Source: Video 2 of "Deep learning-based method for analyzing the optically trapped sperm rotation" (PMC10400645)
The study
The authors hold single live human sperm with optical tweezers (532 nm laser, 100x oil objective, NA 1.4), segment the head in each camera frame with a U-Net++ network, fit an ellipse to it, and use the ellipse angle to measure how the head's projected orientation changes.

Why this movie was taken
The caption gives only the video number. It appears to be a raw single-panel recording of one sperm in the region around the trap. Which cell it is, the laser power and the storage condition are not stated; the paper compares sperm chosen for different motility, and trapped with untrapped sperm. Imaging is unstained greyscale under LED light, with no fluorescent marker. The camera ran at 163 frames per second and trapping was limited to 4 s, but the playback speed is unknown and many frames are repeats. No clock or scale bar; a human sperm head is about 4–5 µm long and 2.5–3.5 µm wide.

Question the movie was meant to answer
Do the position, outline and orientation of the sperm head change over time, and if so, how?

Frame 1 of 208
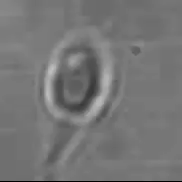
A single human sperm is lying with the broad face of its flattened head toward the viewer, since the outline is a full oval, clearly longer than wide, rather than the narrow profile expected edge-on. The head holds tightly packed, protamine-bound DNA under an acrosomal cap; no stain separates these, and contrast comes from refractive index, with the surrounding rings produced by diffraction and defocus. The bright patch toward the front may be the acrosomal region or a vacuole, but focus could also create it.

The neck and proximal flagellum, presumably the midpiece with its mitochondrial sheath, leave the opposite end at an angle to the head's long axis, so the cell is bent at or just behind the neck. In a live sperm, dynein motors slide the axonemal microtubules against one another, and the resulting bends push and turn the head, often rolling it about its long axis. Optical tweezers pull the high-index head toward the laser focus, restraining its travel while flagellar torque can still rotate it. The head's position, outline and angle therefore report the balance between beating and trap.

One frame cannot show whether this bend belongs to an active beat or a fixed posture, or whether the trap is already holding the cell.

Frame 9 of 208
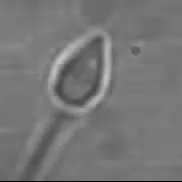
The sperm has turned its head by about 15° while its centre moved by less than a tenth of a head length, so orientation changes more than position. The broad oval has become a teardrop with a pointed front and wide base. A rigid, DNA-packed head would not deform this way, so this is probably a roll about the long axis: a human sperm head is pear-shaped from the side, tapering toward the acrosomal tip. The front and midpiece also look sharper while the particles fixed in the field look the same, so the cell has probably tilted into the focal plane; the microscope's focus did not change.

The head's long axis now lies along the line of the midpiece, largely removing the bend seen at the neck. Either the neck or flagellum straightened, or roll turned a fixed bend edge-on; one view cannot tell. In the paper's full-field movie of the same cell, however, the whole visible flagellum goes from curved to nearly straight over several head lengths, which favours active bending. The trap or coverslip contact restrains travel. Each camera image is held for eight frames, so the turn's speed cannot be judged.

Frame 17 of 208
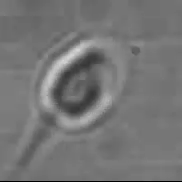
The sperm has tipped its head in depth and slipped about a tenth of a head length tailward. The pointed teardrop has become a shorter, rounder oval. Its front and one flank have faded, the other flank stays crisp, and extra diffraction rings surround it. A rigid head cannot shorten, so the acrosomal end has probably pitched out of the focal plane, perhaps combined with a roll back toward the broad face. The fixed particles keep the same appearance, so this is motion of the cell and not of the focus.

In the image plane the head and midpiece turn little, both by roughly 5°, but the neck now joins near one corner of the head base. That offset could come from roll of an asymmetrically attached neck as easily as from bending there, so this step gives no clear evidence of flexing at the neck. In the full-field movie the flagellum is visibly bent again and leaves the focal plane a short way behind the head, so flagellar bending is the likely driver, with trap torque a possible contributor. Two turns cannot distinguish rocking from continuous rolling.

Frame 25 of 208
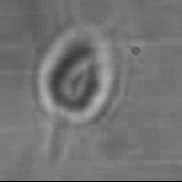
The front of the sperm has now swung back, and the midpiece has turned farther than the head: about 25° against about 15°, both in the same direction. The neck still joins near the same corner of the head base. Much of this is a turn of the whole front of the cell, with a smaller change of angle at or behind the neck. In the full-field movie the flagellum has also changed shape, now curving and blurring out of focus behind the head, so an active bend farther back probably drives the turn. The head's centre moved about a tenth of a head length, mostly tipward, so the cell pivoted close to its head, as expected if the trap or coverslip contact holds it there.

The head has also changed tilt: its faded front and flank have reappeared, giving a longer, tapered oval with a more even rim. This fits the acrosomal end pitching back toward the image plane, perhaps with some roll. The midpiece is fainter and visible over a shorter length, so it has probably tipped out of focus. Repeated frames hide the speed of this turn.

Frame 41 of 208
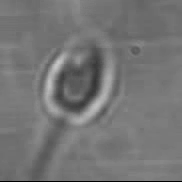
The sperm's proximal flagellum swings steadily sideways by nearly 20° over two steps, reversing the swing of the previous pose. The midpiece first reappears over a greater length, having tipped back toward the focal plane, then swings further to the same side. In the full-field movie the whole flagellum is now visible as a long, shallow curve that differs between these two poses, which supports an active bend moving the midpiece.

The head stays almost in place but changes tilt: its outline narrows, then its front fades on one side while the opposite flank stays dense. The acrosomal end has probably pitched out of focus again, with some roll. Because only one side of the front has faded, the apparent head axis is unreliable here: the paper's fitted ellipse jumps by more than 20° in the last step, while the faint outer rim suggests much less turning. The change of angle at the neck therefore cannot be measured in this pose. The return of front fading favours back-and-forth rocking but does not prove it. A bright patch near the front could be a vacuole or a tilt-dependent optical effect.

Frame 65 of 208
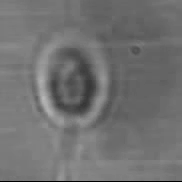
The sperm has swung its head and proximal flagellum together one way, then back past the starting angle, so this is a reversing motion and not steady turning in the image plane. The midpiece goes out by about 15° with the head reaching roughly 45° from its later upright pose; then the head returns by about 45° and the midpiece by about 30°, leaving the neck near the middle of the base and the midpiece almost in line with the head. The head's centre shifts sideways by about an eighth of its length during the return while the nearby particle stays put, so the cell is pivoting near its head; stage drift is not the cause.

Reversal weakens passive realignment in the trap, which should settle toward one orientation, and favours alternating flagellar bends driven by dynein, with the head restrained. The full-field movie agrees: the flagellum goes from strongly curved to nearly straight to curved again over these poses.

The pointed teardrop reappears during the return before giving way to a broader, symmetrical oval, so that pose recurs, probably through rolling with pitch. The midpiece fades to a pale-edged trace, suggesting that it has left the focal plane. Roll could still be rocking or full rotation.

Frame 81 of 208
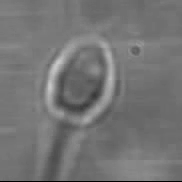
The sperm has rolled again, from a broad oval to the pointed teardrop and back to a broad, tapered oval, while its head drifts sideways by about an eighth of a head length, undoing the shift of the previous swing. This is the teardrop's third appearance, so the head is returning to a preferred pose or passing through it in a cycle, as expected if an actively beating flagellum rolls a restrained head.

In the teardrop pose, the midpiece sharpens and lines up with the head, so neck and head base have come back near the focal plane. The head then turns by about 20° and the midpiece by about 10° in the same direction, and the neck shifts from mid-base toward a corner. The unequal turn suggests a small bend at or behind the neck, but part of that offset may be a bend that was hidden edge-on and exposed by roll.

The bright patch now lies toward one flank instead of near the midline. If it is a real vacuole, this supports roll, but a tilt-dependent optical effect could mimic it, and rocking versus full rotation remains unresolved.

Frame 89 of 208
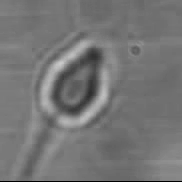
The sperm has rolled and tilted into its pointed teardrop pose for the fourth time, while its head centre has shifted by less than a tenth of a head length. The front has narrowed to a dense tip and the bright patch has vanished. A vacuole could have turned out of view, but the patch may equally be an optical effect of the broad-face pose. Extra fringes along one flank and a faded rim beside the tip suggest some sideways tilt.

The head and midpiece have both turned by about 10° in the same direction, so their long axes stay within a few degrees of each other, as in the preceding teardrop. What differs is that the neck now joins at a corner of the head base. Because the head is also tilted differently, that offset may simply be an asymmetric neck attachment exposed by roll; it is not evidence of flexing at the neck. The front of the cell has therefore turned largely as one piece, with the full-field movie showing a long, gently curved flagellum behind it. The cell held its pose through repeated frames before this switch, so neither its speed nor the direction of roll can be read.

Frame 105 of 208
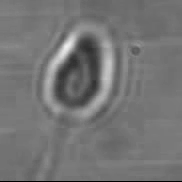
The sperm opens a clear bend between head and flagellum, then closes it. In the first step the midpiece swings outward by about 10° while the head turns back the other way by about 15°, so their axes end nearly 20° apart. Roll alone might expose some of this, but opposite turning is best explained by flexing at or behind the neck as the flagellum bends; in bovine sperm, head kinking at the neck is coupled to tail beating [PMC8217517]. The head meanwhile shows a wider oval with a faded front and the bright patch, so it has also rolled and pitched.

Next, the midpiece swings back by roughly 20° while the head axis hardly turns, bringing the two nearly parallel again. The outermost midpiece positions so far have come at intervals of about five camera images, as a repeating beat would produce.

The head becomes longer and lopsided, the patch disappears, and the strongest outer fringes move to the opposite flank from those in the last teardrop, suggesting an oblique view tilted the other way. The head also advances tipward by about a tenth of its length while the nearby particle stays put. Flagellar thrust against an elastic restraint could do this, although part may be apparent displacement from tilt. The midpiece fades and its centre turns pale, so it has probably left the focal plane.

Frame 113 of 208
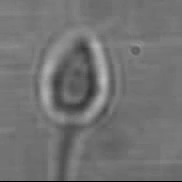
The sperm has swung its head and midpiece together by about 10°, keeping the two axes nearly parallel, and the neck has moved from a corner of the base to close to its middle. Such matched turning needs little change of angle at the neck, so the driving bend probably lies farther back; in the full-field movie the flagellum curves well behind the midpiece. The recentred neck is more likely a change of roll than a bend.

The head has also tilted differently: its outline is shorter and more evenly tapered, and the front of one flank has faded while the opposite one has become clearer. The midpiece is now dark and continuous from the neck, so it has come back toward the focal plane, perhaps as the acrosomal end pitched out of it.

The head has slipped tailward by nearly a tenth of its length, recovering most of its earlier advance while the nearby particle stayed put. That fits an elastic restraint pulling it back, but tilt could account for so small a shift.

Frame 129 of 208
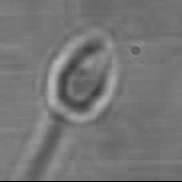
The sperm probably rolls toward its other flank, then swings its midpiece and, less far, its head, showing again that it can turn while its head centre shifts by only about a tenth of a head length. The first step was mainly roll with pitch: the crisp flank became the opposite one and the front faded, while the midpiece turned by about 10°. The midpiece then reversed by about 30° and the head axis followed by only about 10°, leaving the neck at a corner of the base. This reversal and the unequal turning fit alternating flagellar bends pivoting a restrained head, with flexing at or behind the neck; in the full-field movie the flagellum changes from nearly straight to strongly curved across this step.

The bright patch reappeared off-centre in a still tapered head, then lay nearer the midline. That weakens the earlier link to the broad-face pose alone, and fits a vacuole or another fixed feature carried by roll, although a tilt-dependent optical effect could still mimic it. The poses switch abruptly between held images, so the true beat rate and full rotation cannot be established.

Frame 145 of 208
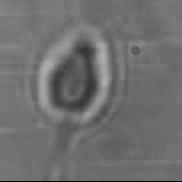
The sperm completes another outward swing of its flagellum and starts back, passing through head views it has shown before. First, the midpiece swings outward by about 10° and sharpens, the front fades and the stronger outer rim switches flanks, suggesting pitch with roll. The faded front makes the head axis too uncertain to say how far the head turned. This view closely matches the one at the previous outward extreme, five camera images earlier, and the midpiece is again near its outermost angle.

The midpiece then swings back by roughly 20–25° and the head by perhaps half that or less, bringing the neck near mid-base. The farther part of the midpiece turns pale, probably because it has left the focal plane, and the head edges tipward, as it did at the same stage of the previous cycle. So the midpiece swing, head tilt and push recur together, as expected if one flagellar beat drives all three, although widely spaced images could disguise the true period.

The head narrows to a lopsided teardrop with a dense tip, and the bright patch disappears again. That recurrence fits a roll-dependent feature such as a vacuole. The head centre shifts by only about a tenth of its length relative to the stationary particle, so travel remains restrained; rocking versus full rotation is still unresolved.

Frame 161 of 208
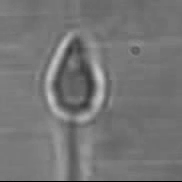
The sperm carries its inward flagellar swing through, past the head axis, before reversing and lining up its head and midpiece. The midpiece first continues in the same direction by roughly 25°, crossing to the other side of the head's long axis, while the head follows about half as far and the neck stays near mid-base. This is the farthest the midpiece has gone to that side. It then reverses by about 10° while the head axis hardly turns. Swinging to both sides of the head fits alternating dynein-driven bends turning a restrained head, with some flexing at or behind the neck.

The head passes from a lopsided teardrop through a broad oval with a faded front to a narrow, sharply outlined teardrop, probably by rolling and then pitching its tip back toward the focal plane. The midpiece is now visible along its length in the field, and in the full-field movie the flagellum runs nearly straight for several head lengths, so head and proximal flagellum lie close to one plane. This aligned teardrop was seen earlier, which supports a repeating motion.

A small bright patch persists near the midline, so narrowing does not always hide it; a vacuole or a tilt-dependent optical effect could explain that. The head centre barely shifts, and rocking versus full rotation remains unresolved.

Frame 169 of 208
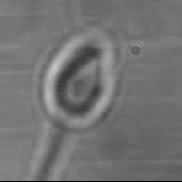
The sperm has pivoted its head and proximal flagellum the same way, leaving the straight, aligned pose. The head has turned by roughly 15–20° and the midpiece by about 25°, while the head centre moved by less than a tenth of a head length and the nearby particle stayed put. Most of this turn needs little change in neck angle, so the driving bend probably lies farther back: the full-field movie shows the flagellum changing from nearly straight to a smooth curve behind the midpiece. The neck now joins off-centre toward one corner of the base, which may reflect slight flexing there or an asymmetry exposed by roll.

The sharp teardrop has become a broader, lopsided oval: the front is blunter and fainter, one flank stays dense while the other fades, and outer fringes strengthen. The head has probably rolled partway toward its broad face as the acrosomal end pitched out of focus. A similar pose occurred five camera images earlier, again straight after an aligned midpiece, so the order of poses is repeating. The bright patch has become a wedge near the faded flank, consistent with a vacuole carried by roll or a tilt-dependent optical effect. The pose held, then switched between consecutive frames, so its true speed remains unknown.

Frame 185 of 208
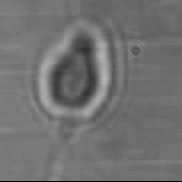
The sperm swings its flagellum outward, then back past its starting angle, while its head tilts, rolls and edges forward. The midpiece first turns 10–15° and darkens, with the head axis following by less. The front fades into a blunt oval as the other flank becomes dense, so the acrosomal end has probably pitched out of focus with some roll. The midpiece then returns by roughly 25° and the head by about 10°, bringing the neck nearer mid-base, again as alternating dynein-driven bends would predict.

The head now shows a dense, narrow tip with a shoulder on one flank, probably an oblique view of its pear shape, and the bright patch has gone. It has advanced tipward by a little over a tenth of its length relative to the stationary particle, while the midpiece has turned pale. Both views closely repeat the pair seen five camera images before, and the lopsided pose has now combined a tipward push with a pale midpiece in three successive cycles. That favours a repeating three-dimensional beat pushing against an elastic restraint. Tilt could still exaggerate the advance, and roll direction remains unresolved.

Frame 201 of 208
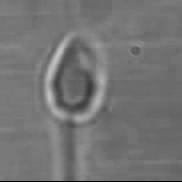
The sperm draws its head back after the forward push, straightens at the neck, then rolls with little further swing of the flagellum. In the first step, the head slips tailward by nearly a tenth of its length while the nearby particle stays put, again as an elastic restraint would produce, though tilt could exaggerate it. The midpiece swings about 10° into line with the head and turns dark and continuous, so it has come back toward the focal plane. Meanwhile the dense tip gives way to a broad, faded front, suggesting that the acrosomal end has pitched out of focus.

In the second step, the midpiece holds its direction but the head narrows into a lopsided teardrop, and the crisp flank switches sides. This is mostly roll with some pitch, so head roll need not accompany a sideways swing of the midpiece. The bright patch sharpens beside the fading flank, as it did in an earlier oblique pose, which fits a vacuole carried by roll, although a tilt-dependent optical effect remains possible.

Both views repeat those seen five and ten camera images before, in the same order. The sperm is therefore cycling through a stereotyped set of head poses and not settling into one, as an ongoing beat would drive.

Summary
A sperm swims because axonemal dyneins slide microtubule doublets and bend the flagellum. When its head is restrained, that work turns the head instead of carrying the cell forward. Here one human sperm kept its head near one place from frame 1 to 201 while its orientation changed repeatedly. The movie holds 26 camera images for eight frames each. The midpiece swung to and fro over roughly 50°, returning to a similar angle about every five images; outward extremes came near frames 17, 49–57, 97, 137 and 177. From frame 97 on, whole head poses also recurred every five images (97, 137 and 177; 121, 161 and 201). This repetition favours active beating over passive settling in a trap. The rigid head alternated between broad ovals and teardrops, probably by roll and pitch. It edged tipward at frames 105, 145 and 185, then slipped back, as an elastic restraint would allow. The distal flagellum lies out of view here, but the paper's full-field movie of the same cell shows it changing curvature from image to image while neighbouring sperm swim freely past.

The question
Yes. Orientation clearly changes: the head axis swings both ways by up to about 45°, most between frames 49 and 65. The projected outline also changes, from oval (frame 1) to lopsided forms (105, 145) and a narrower teardrop (161, 201). This is probably rotation of a rigid head in depth; fixed particles stay equally sharp, so the microscope's focus did not shift. Position changes little, by about an eighth of a head length or less at each step, with no net travel. Time is uncertain. A neighbour moves about half a head length per image, far too fast for a human sperm if these were consecutive 163-per-second images, so images were probably skipped. The five-image cycle may then be the beat, the roll or an alias of either. Other trapped human sperm roll at about 7–8 times per second [PMC9790903] and tethered ones beat near 20 Hz [PMC5680276]. The trap is not visible, so laser restraint cannot be separated from coverslip contact.

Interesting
The head and midpiece sometimes turn together (frames 105–113), sometimes unequally (121–129) and once in opposite directions (89–97). The neck probably flexes as a compliant joint, as described in bovine sperm [PMC8217517], but roll could expose a fixed bend. Confidence is moderate. High-speed three-dimensional imaging of head, neck and flagellum would test this.

A bright patch near the front comes, goes and shifts toward one flank (present in 1, 41, 121 and 201, absent in 105, 145 and 185), and in later cycles it returns with the same poses. It could be a nuclear vacuole carried by roll, which others describe as a nuclear concavity [PMC4346294], or a lens-like effect of tilt. Confidence is low. Focal stacks, quantitative phase imaging, or acrosome and DNA stains on the same cell would distinguish them.

The tipward advances (105, 145, 185) coincide with a paler midpiece, and the returns after 105 and 185 with a darker one. Thrust and out-of-plane bending may be coupled within a beat. Confidence is low: at frame 9 the head sits equally far forward with a dark midpiece, and tilt could mimic displacement. Calibrated force tracking in a trap, with and without dynein inhibition, would test it.

